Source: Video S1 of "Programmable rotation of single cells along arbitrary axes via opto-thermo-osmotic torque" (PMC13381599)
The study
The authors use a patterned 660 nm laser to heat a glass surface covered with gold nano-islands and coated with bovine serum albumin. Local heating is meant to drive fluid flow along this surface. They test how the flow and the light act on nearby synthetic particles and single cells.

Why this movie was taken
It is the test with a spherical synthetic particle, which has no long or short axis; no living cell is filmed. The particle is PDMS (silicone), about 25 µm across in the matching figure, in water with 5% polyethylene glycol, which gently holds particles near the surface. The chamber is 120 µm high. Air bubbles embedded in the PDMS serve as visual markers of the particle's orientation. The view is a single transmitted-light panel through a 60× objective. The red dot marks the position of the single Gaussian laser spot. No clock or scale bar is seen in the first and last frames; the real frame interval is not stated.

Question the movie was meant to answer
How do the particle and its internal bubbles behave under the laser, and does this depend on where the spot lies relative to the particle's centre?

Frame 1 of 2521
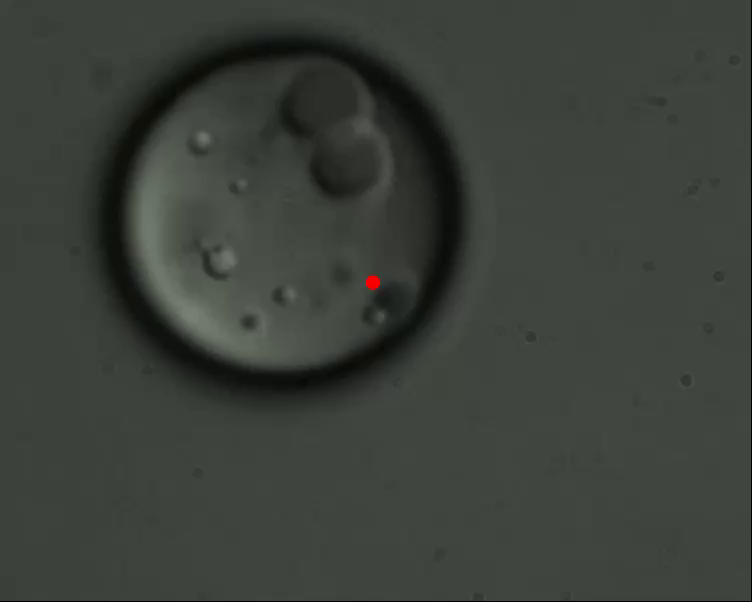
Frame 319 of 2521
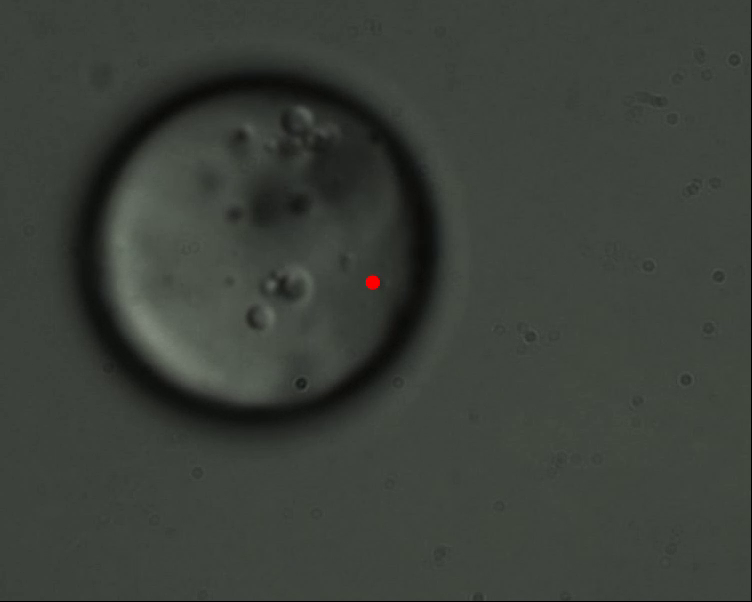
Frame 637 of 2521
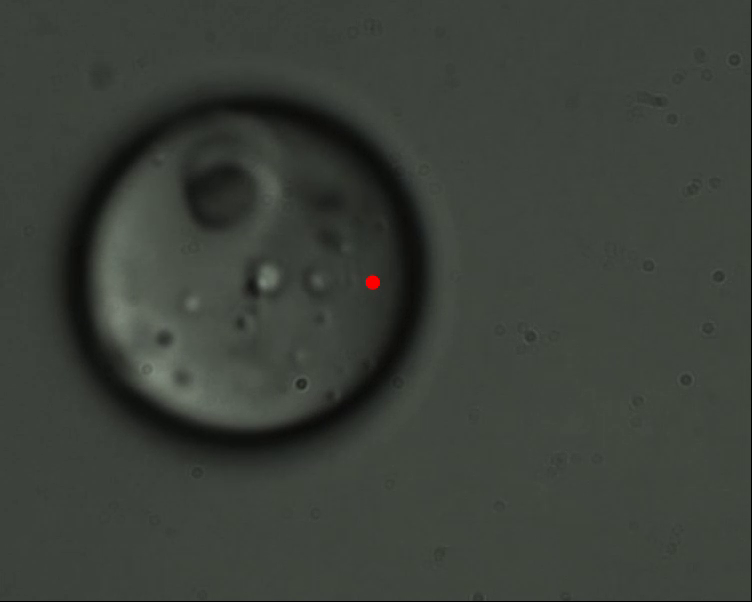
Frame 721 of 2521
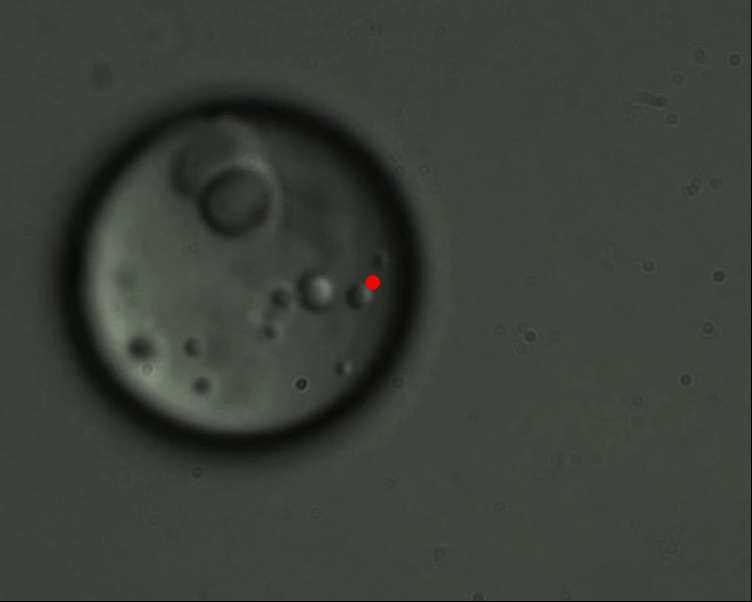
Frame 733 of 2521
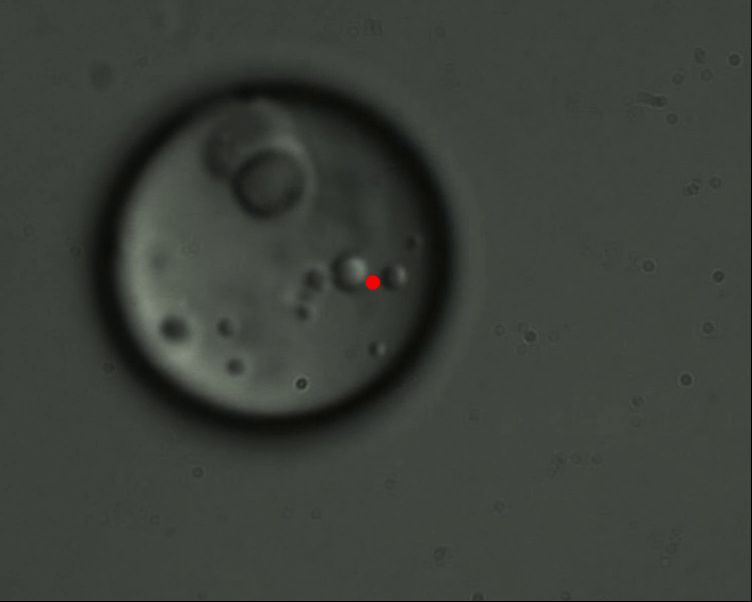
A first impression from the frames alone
An off-centre spot rolls an isotropic sphere continuously out of plane, and the roll axis is steered by the spot bearing. Seen: focused bubbles cross toward the spot, blur at that side and return at another depth, about an axis roughly parallel to the wall and perpendicular to the centre-to-spot line. This holds for four bearings, and the axis also follows slow bearing changes. Near frame 2236 the starting bubble face returns but rolls nearly the opposite way, so uneven inclusions do not set the direction. Inference: the torque comes from asymmetric heated-wall flow and needs no shape axis. A held centred spot was never shown.

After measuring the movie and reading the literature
Off-centre heating spot rolls a round bead
In one movie of one round silicone bead, the bead rolls about an axis lying flat along the glass, at right angles to the line from its centre to the heating spot, as the source paper already reports.

This is one bead in one movie. No centred spot, labelled laser-off period or gold-free bead was filmed, so the movie can show steering by the spot but not its cause.

The steering is real. The bubbles move as points fixed in a rigid ball turning about an axis flat along the glass. I fitted a three-dimensional rotation to tracked bubbles in 31 windows and kept 27; the fit recovers known rotations. In all 27, across four spot placements, the roll direction lay within 17.3 degrees of the line from bead centre to spot, median 6, far beyond shuffled bearings. Tracked bubbles moved toward the spot in all 27 windows, 370 tracks against 12. In the three long segments the axis followed slow bearing drift.

The far half of each orbit is poorly seen. I found 16 turnarounds at the edges, and sharpness did not tell near from far bubbles. The bead's own unevenness is unlikely to set the direction: one similar face, at frames 1-61 and 2201-2261, rolled in opposite senses (by eye). Rolling stalled within all three repositionings, perhaps because the laser was blocked, but it also continued in parts of the last one.

Lopsided wall flow is the paper's explanation and fits. Other heat-driven forces share its symmetry. The bare-glass control is a yeast cell under a half-ring, not this bead.

The result is not new. The paper reports four spot-selected axes for this sphere, says shape does not define the axis, and shows this footage in Fig. 2d; Fig. 2c simulates zero torque at zero offset. The nearest other paper opened, PMC10189788, reviews yeast rotation by thermo-osmotic flow on a gold-particle substrate. PMC13161375 spins homogeneous spheres with a different flow.

One by-product remains. Matching Fig. 2d's time stamps to the movie by eye suggests about 30 frames per second, so the bead turns near 2 RPM; Fig. 2c plots about 7.4-10.4 RPM. The supplement's speed recipe returns about one cycle per track in 146 of 147 real tracks, so it inflates speed when only part of a turn is tracked. Yet only 17 of 147 of my tracks gave the plotted range; the median was 4.0 RPM. The inflation is shown; its role in the paper is not. Other recordings, powers or wrong time stamps could explain the mismatch.

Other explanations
1. Other heat-driven forces with the same symmetry (bead thermophoresis, thermoelectric or depletion torque, convection): about 0.14 combined. Same axis and sense predicted; this movie cannot separate them. The paper puts convection at least three orders of magnitude lower.
2. Direct optical torque: about 0.03. The paper calls it negligible for a Gaussian spot. S4 stops after tipping, but that is a yeast cell under a half-ring, an indirect control.
3. Uneven bubbles set the direction: about 0.02. Against: reversal for a similar face (1 pair) and axis following bearing.
4. Passive rolling by drift along the wall: under 0.01. The bead's centre moves little while it rolls, and rolling stalls during the fastest repositioning.
5. Tracking artefact: under 0.01. Synthetic zero rotation returns 0.004 deg/frame.

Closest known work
PMC13381599 (source, opened): the same result from the same movie; nothing of the main claim is left as new. What is added here is a measured axis-bearing agreement and the speed query.
Nearest other paper opened: PMC10189788 (review, same group): out-of-plane rotation by thermo-osmotic flow from a light-absorbing gold-particle substrate. Same: flow type, wall-parallel axis. Differs: yeast cell, two co-focused beams (785 nm trap, 532 nm heat), no spot-steered axis of a sphere in the passages read.
PMC13161375 (opened in passages): homogeneous spheres and tiles spun out of plane, tiles about different axes. Differs: scanned laser, viscous medium, thermoviscous flow.
PMC12893283 (not opened, abstract): torques switched by displacing ring vortices; differs in using nanoparticle assemblies.

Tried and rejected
Whole-image recurrence as a period finder: largest off-diagonal value 0.38, no clean period; the axis drifts.
Rate against offset: r = -0.39 over 27 windows, mixing placements; not claimed.
Sharpness as a depth label: failed, 13 of 27 windows positive; medians 0.22 toward and 0.24 away. So which half of the bead is in view, and the absolute sense of the torque, is undetermined.
Earlier wording that rolling stops whenever the bead is moved: narrowed, since it continued at 2281-2291 and 2311-2341.
Earlier use of a face returning after about 850 frames as independent proof of speed: withdrawn, judged by eye and the face is tilted.

